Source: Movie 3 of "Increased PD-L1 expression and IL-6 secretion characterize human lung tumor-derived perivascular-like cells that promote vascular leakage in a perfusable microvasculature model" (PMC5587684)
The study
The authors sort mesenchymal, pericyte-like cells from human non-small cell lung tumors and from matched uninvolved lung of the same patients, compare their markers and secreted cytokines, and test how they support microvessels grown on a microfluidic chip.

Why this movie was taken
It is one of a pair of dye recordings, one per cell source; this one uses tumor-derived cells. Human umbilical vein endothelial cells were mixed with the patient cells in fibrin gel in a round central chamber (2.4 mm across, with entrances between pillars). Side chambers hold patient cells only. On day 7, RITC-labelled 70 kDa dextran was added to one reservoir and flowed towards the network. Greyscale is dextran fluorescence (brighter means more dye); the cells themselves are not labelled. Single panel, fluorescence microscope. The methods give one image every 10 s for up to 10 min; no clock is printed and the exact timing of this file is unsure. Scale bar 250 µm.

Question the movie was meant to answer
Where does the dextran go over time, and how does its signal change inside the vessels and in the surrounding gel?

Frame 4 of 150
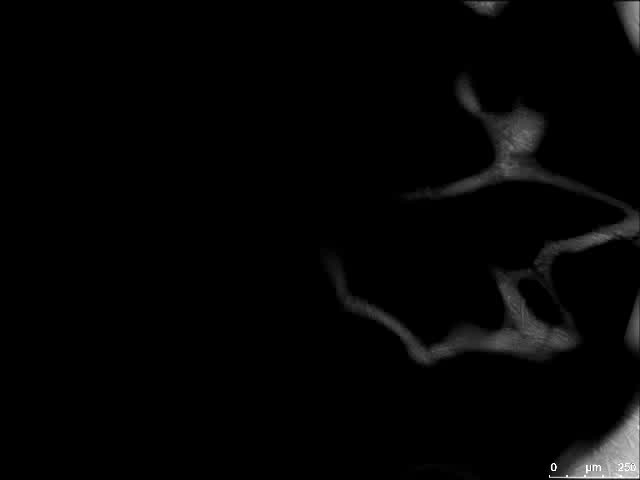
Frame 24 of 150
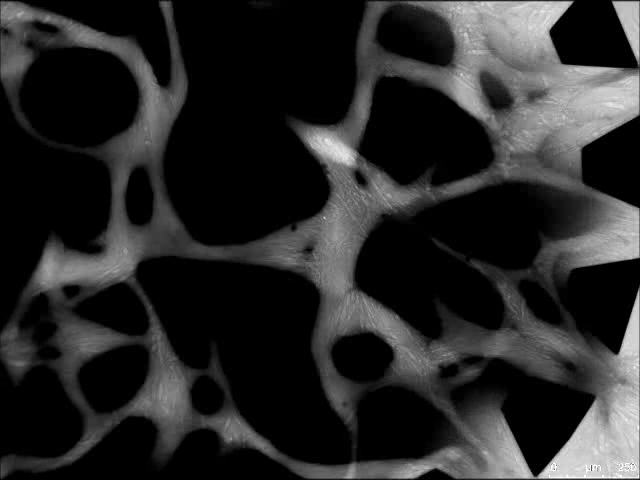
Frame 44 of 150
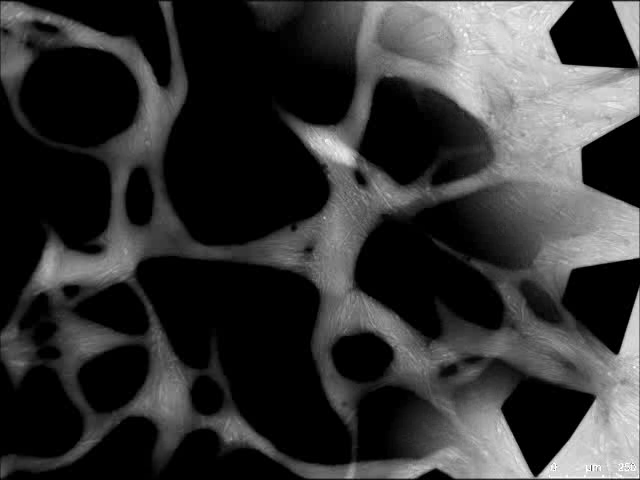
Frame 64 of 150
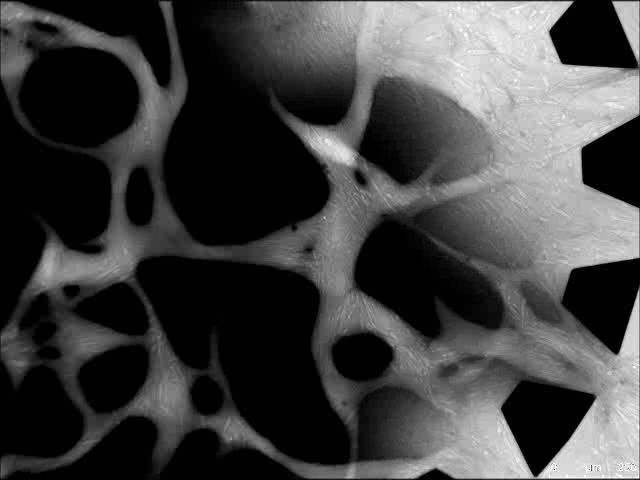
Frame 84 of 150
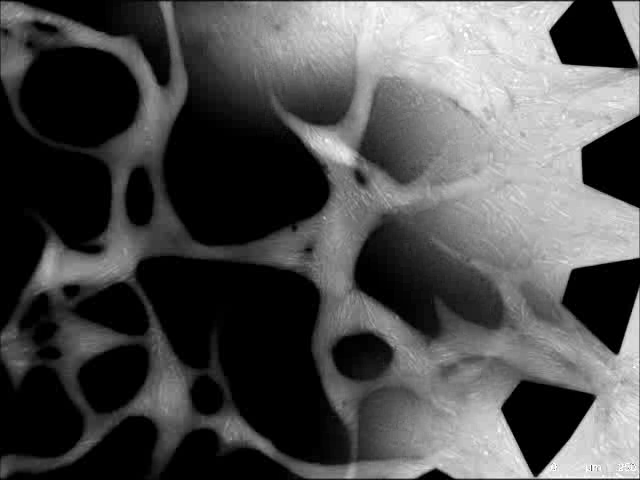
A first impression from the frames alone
The gel source starts at entrances where no lumen opens, so missing anastomosis may set the apparent leak. Seen: in frame 8 the inlet-side hub is full, but its blunt edge faces black gel across the entrance, so it was fed by another path. By frame 12 a rounded lobe, brighter than the hub, pushes in from the channel side and fills the gap by about frames 16-28. Adjacent pockets then grey. Inference: dye enters bare fibrin at entrances the endothelium has not spanned. The number of connected entrances could then differ between chips and look like a difference in wall permeability.

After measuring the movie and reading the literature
Dye floods gel through unsealed chip entrances
In this one tumour-cell chip, dye entered the gel from the inlet gaps as a moving front, so much of the grey outside the vessels near the inlet need not have leaked through vessel walls.

Limits first. Only two dye chips are available, without depth, and no entrance was sealed experimentally. Whether entrance sealing affects the paper's permeability result is untested.

The observation itself is confirmed. The upper hub is full of dye by frame 6 (123 grey levels) while the gap beside it reads 0. A channel-side lobe then advances and the gap climbs to 45 at frame 11, 135 at 16 and 183 at 28; the hub rises only afterwards. The hub was fed by a thin vessel from the next entrance. A second entrance, lower down, shows the same blunt filled vessel facing dark gel, so the pattern is at 2 of 4 measured S3 entrances.

All 4 S3 entrances flood by frame 17. One, E2, does so although a filled vessel passes through it, which counts against the simple rule that gel floods only where no lumen opens. In the normal-cell movie 2 of 4 entrances flood by frame 60, one as early as frame 16, and 2 with filled vessels only at 99. Incomplete sealing describes these cases better than missing connection.

Deeper in S3, gel arrival follows distance from the inlet (partial rho 0.64-0.73) and barely distance from the nearest wall (-0.02 to 0.17). Nine of 16 pockets grey first on the inlet side, one on the far side, six are undecided, and five stay under 10 to the end beside filled vessels. In S2 the pattern is weaker: 7 of 32 inlet-first, 2 far-first, 23 undecided. There, near-wall gel is brighter than deeper gel in 5 of 5 distance bins, which may be wall leak or blur. Some true leak is therefore not excluded in either chip.

The CD31 picture of BE139 in Fig. 5D appears, by eye, to be this chip rotated. It shows endothelial strands at the entrance mouth and a weaker patch before the hub, so the entrance is not simply bare fibrin. Front speed hints at slow flow through gel, but the fits do not separate flow from diffusion.

The paper reads extravascular dye as vessel leakage and, in the passages read, does not score entrances or state segment distance from the inlet. Its patient-level result is not overturned. The mechanism is known: PMC8861308 lines the channel with endothelium to prevent just such tracer entry. What is left as new is a counted case in this one published movie. Scoring entrances, and measuring segments before the front reaches them, would decide its weight.

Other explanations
1. True wall leak near the inlet: about 20% as main source in S3, likely a contributor. For: S2 near-wall excess in 5 of 5 bins, E2 flooding beside a filled vessel, 1 of 16 pockets far-side first. Against: dark lane at E1 with a full hub, 9 inlet-first pockets and 5 dark pockets of 16.
2. The E1 lobe is a blind lumen open to the channel that then leaks: about 25% for this entrance. For: CD31-rich mouth, rounded outline. Against: soft gradient, spread across the gap and beyond.
3. Delayed filling of a collapsed vessel: about 5%. Against: it takes the whole gap between pillars.
4. Display, flare or focus artefact: under 3%. Against: downstream hub stays 114-120 at frames 6-60 while the gap goes from 0 to 204.

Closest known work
Nearest: PMC8861308 (passages opened). Endothelial cells were seeded in the medium channel to prevent tracer leaking from channel into hydrogel; it also tracks 70 kDa dextran fronts in gravity-driven flow through gel. Same mechanism, different chip and cells.
PMC7787972 (opened): endothelial seals at communication pores give no obvious nonphysiological 70 kDa dextran leakage; the sealed counterpart.
PMC5556097 (opened): dextran added before lumens open forms a channel-to-fibrin gradient.
PMC6208892 (opened): apparently the same chip type and group; networks largely closed to pillars at high nintedanib, dye leak at 10 nM read as wall permeability.
Left as new: only that this published representative movie shows the known artefact, with counts. The source's reference 20 was not opened.

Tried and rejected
Lobe brighter than hub as proof of gel filling: rejected, optical depth differs. Lumen absence as the strict predictor: rejected, S3 E2 floods beside a filled vessel. S2 as a clean negative: rejected, its lower and top entrances flood. Front shape as a test of flow against diffusion: inconclusive. An S3 lower inner path gave no track. Earlier five-pocket count replaced by all 16 S3 and 32 S2 pockets. CD31 registration is by eye; figure files were not available to scripts. Inlet distance in a check uses an approximate chamber arc.

